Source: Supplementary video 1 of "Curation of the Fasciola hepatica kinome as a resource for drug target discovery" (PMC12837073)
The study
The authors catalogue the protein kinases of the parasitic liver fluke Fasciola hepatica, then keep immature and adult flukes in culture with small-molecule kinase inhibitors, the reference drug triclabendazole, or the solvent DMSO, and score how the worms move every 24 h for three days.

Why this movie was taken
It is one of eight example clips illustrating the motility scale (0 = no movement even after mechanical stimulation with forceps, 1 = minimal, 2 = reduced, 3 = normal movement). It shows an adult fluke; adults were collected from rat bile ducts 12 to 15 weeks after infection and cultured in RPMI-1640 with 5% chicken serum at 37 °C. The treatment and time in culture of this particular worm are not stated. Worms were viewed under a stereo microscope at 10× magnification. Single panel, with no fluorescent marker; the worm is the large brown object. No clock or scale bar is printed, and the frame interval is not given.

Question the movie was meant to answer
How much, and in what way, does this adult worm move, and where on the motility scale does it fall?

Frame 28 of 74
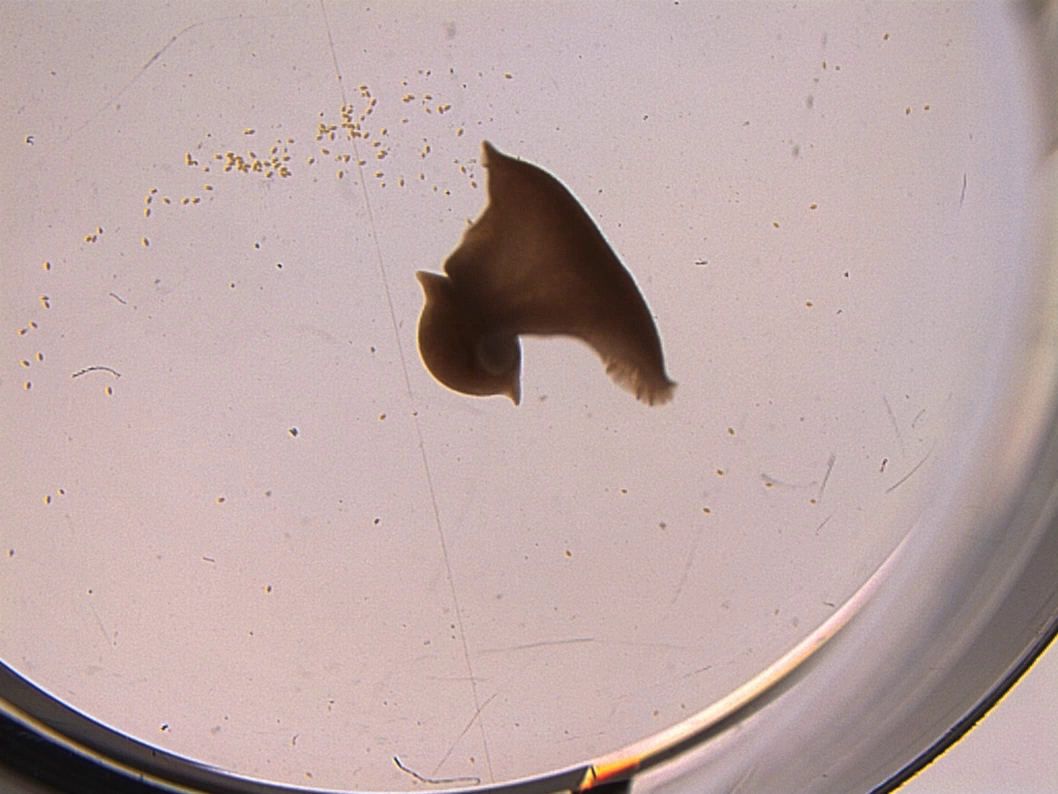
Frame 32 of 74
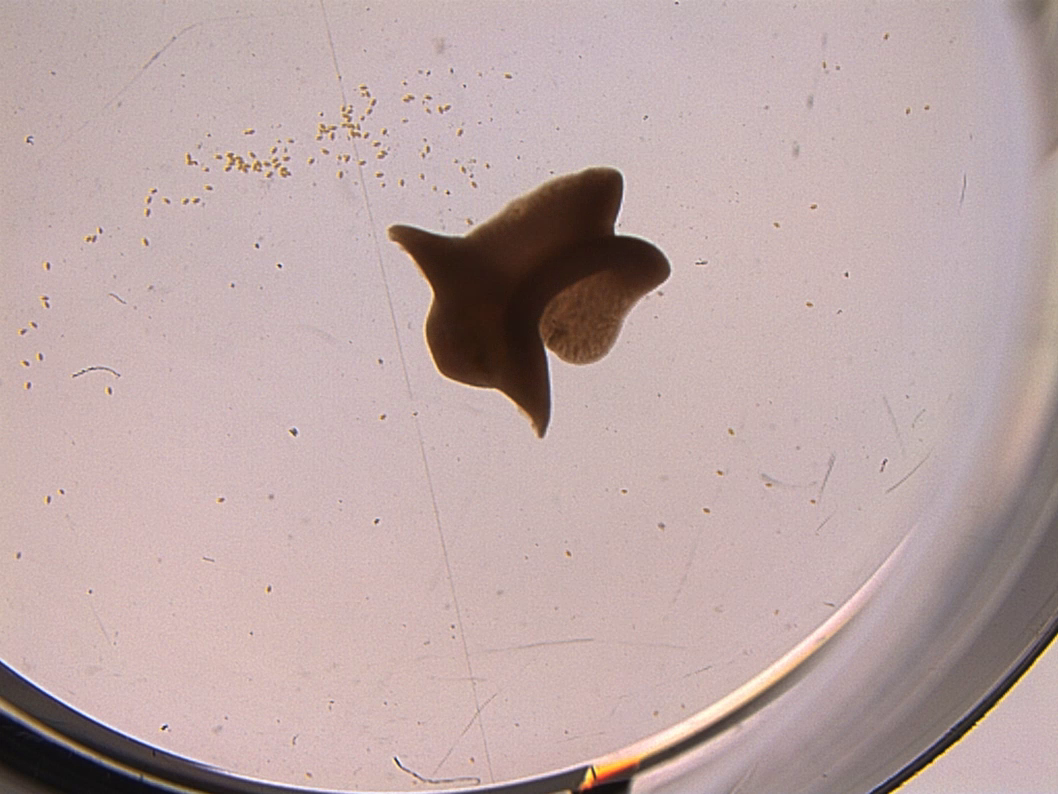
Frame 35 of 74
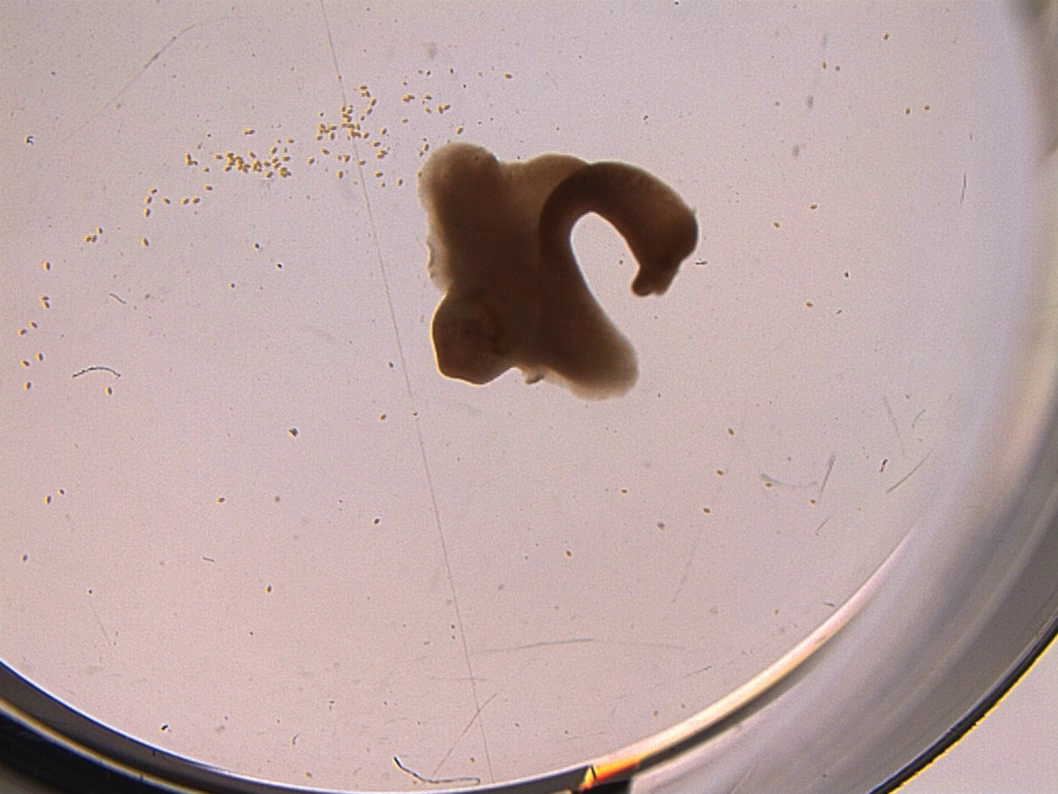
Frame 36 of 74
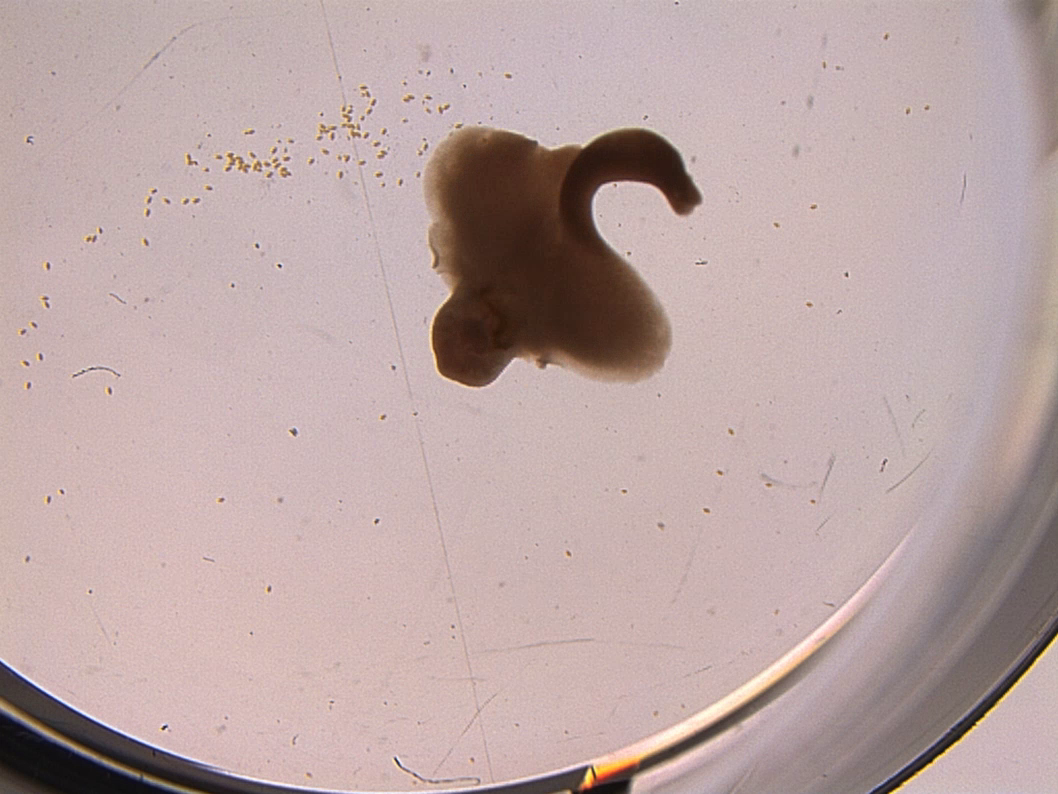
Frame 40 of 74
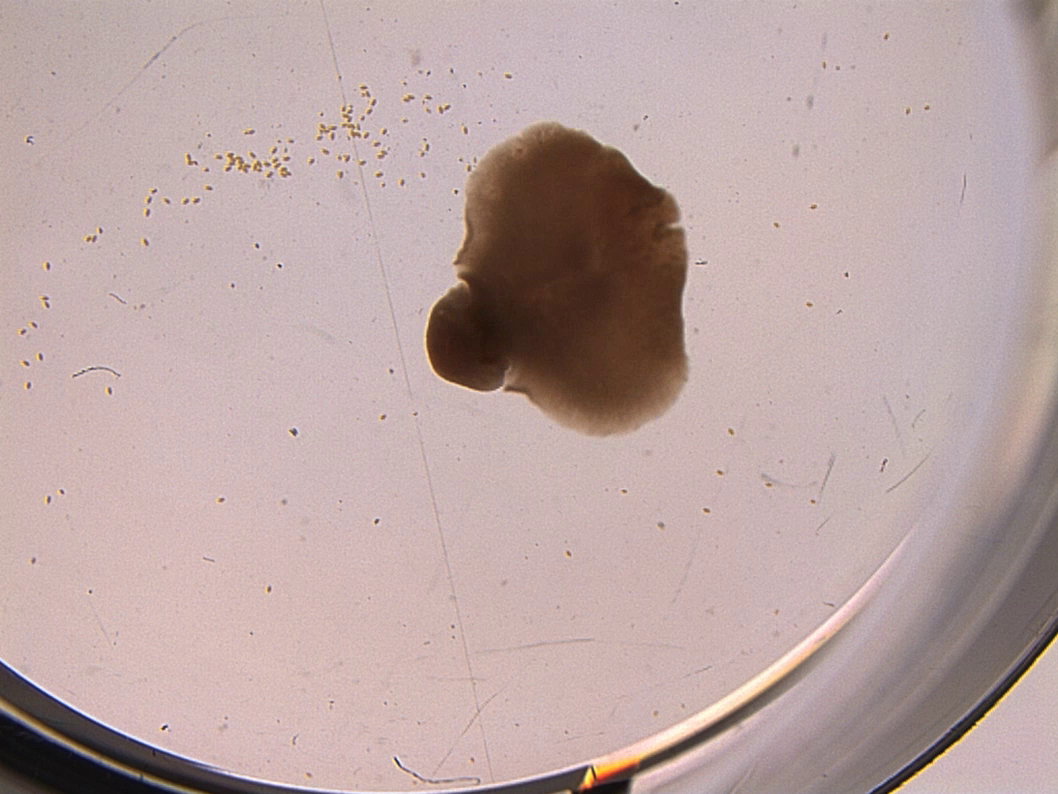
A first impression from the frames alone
Bulge of widening seems to run from head to tail in an anchored fluke: possibly a bile-duct crawling gait without walls to push on. Frames: points appear at both sides of the bulb's base (28, 42-44, 59), lengthen into horns, open into broad shoulders (34-36, 51-52, 67-68) and then become the broad sheet further back (40-42, 59), while the hind body narrows to a hook. A new horn pair starts while the previous bulge still fills the hind sheet (42-44, 59-61), so front and rear are roughly out of phase. Knowledge: flatworm body-wall muscles can drive peristaltic shape change. Inference: a bulge running backward would push on duct walls and drive the worm forward. On an open dish with the head held, it gives no travel. This would mean that little travel in a dish can hide an intact locomotor programme.

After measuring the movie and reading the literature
One normal liver fluke widens rhythmically, perhaps tailward
One healthy adult liver fluke holding its head still changes shape every 16 or so video frames, and in one of three filmed cycles a widening can be followed from head to tail, much like the head-to-tail muscle waves already called normal in young flukes of this species.

What speaks against the finding comes first. A direction test on the whole anchored record finds no tailward direction, though it detects a synthetic wave. Taken cycle by cycle, the sign is tailward in two of three cycles, but mostly within what shuffled frames can give; the third has no consistent sign. The duct-crawling idea needs tubes, beads and more worms, none of which exist here.

What is seen is this. The adult fluke moves its head about 170 px across the open dish in frames 2-8, then keeps the bulb in place, within about 18 px from frame 23 on, while the body cycles through horns, shoulders, sheet and hook. The silhouette resembles itself again after 16 frames, with overlap rising from 0.51 to 0.62. Fewer than three full cycles were filmed.

In one of the three cycles a width maximum can be followed from 84 px behind the bulb in frame 30 to 224 px in frame 43. In the second cycle it reaches 162 px before the body turns edge-on. In the third it reaches 135 px and falls back. A new maximum near the neck coexists with one in the hind body in frames 42-46 and again in the sixties.

A dark mark on the margin acts as a natural bead. It moves out to 212 px, back to 169, is lost briefly, then out again to 205. That favours a moving shape over tissue shifted tailward, but it was read by eye and its identity across the gap is inferred.

None of five other movies shows a like series. The three less motile or dead adults hardly change shape, as expected. The immature worms, some scored normal, instead reach and retract the forebody, which argues against one gait shared by all healthy flukes. There is no second normal adult.

The most likely reading is ordinary body-wall activity, partly peristaltic. Juvenile F. hepatica work already defines normal motility as waves of circular contraction travelling from anterior to posterior and measures migration separately. The source labels this worm score 3 and analyses no gait; Fig. 5 and Supplementary data 2 hold scores only. Because that score counts movement rather than travel, nothing was hidden by the assay.

The claim that walls are needed for travel is untested, and weakened by the early head shift in the open dish. What is left is one adult example with a period in frames and overlapping widenings: ordinary, and of modest interest.

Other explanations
1. A standing cycle of folding and unfolding, front and rear alternating without a true wave: about 33%. For: null whole-record direction, reversed phase in 43-74, cycle 3 falling back. Against: steady cycle 1 front, tailward sign in cycles 1 and 2 for all four bulb centres, and the mark not moving on with the bulge.
2. Projection artefact from curling and turning edge-on as the sole cause: about 5%. It dominates frames 53-58 and 70-74, but 36-46 are broad and flat.
3. Spliced or repeated frames: about 1%. Frame differences never reach zero; lowest are 0.89 and 0.88, at 18-19 and 63-64.
4. Drug-induced movement: about 1%. The caption says normal motility, but the treatment is not stated.

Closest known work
Nearest, opened: PMC4730779. Juvenile F. hepatica; 'normal motility (i.e. waves of circular muscle contraction travelling from anterior to posterior)', scored in 30 s videos, with migration assayed separately in agar. Same species and direction, and motility already kept apart from travel. Left as new: only an adult example with a frame-count period and two overlapping width maxima, from one worm.
Opened: PMC11614084, adult F. hepatica motility scale by speed and intensity, no wave in the passages read. PMC6691982, Clonorchis juveniles migrating to bile acid, no gait in the passages read. PMC12837073 (source), no gait analysis found.
Not opened: PMC12838958 (abstract opening only), a robot modelled on flatworm peristaltic locomotion.

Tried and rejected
Cross-correlation of width bands with the 80 px band: mixed lags. Whole-record direction index: null. Per-cycle index with four bulb centres: tailward sign in cycles 1 and 2 but mostly p 0.04-0.22; cycle 3 changes sign. Peak-time slopes for cycles 2 and 3 are contaminated by the previous bulge still in the hind body. Centroid shift in frames 4-26 as evidence of travel: dropped, because the head tip was already in place by frame 8-9. Frames 1-22 excluded from the kymograph; the worm touches the frame edge in frames 1-3.

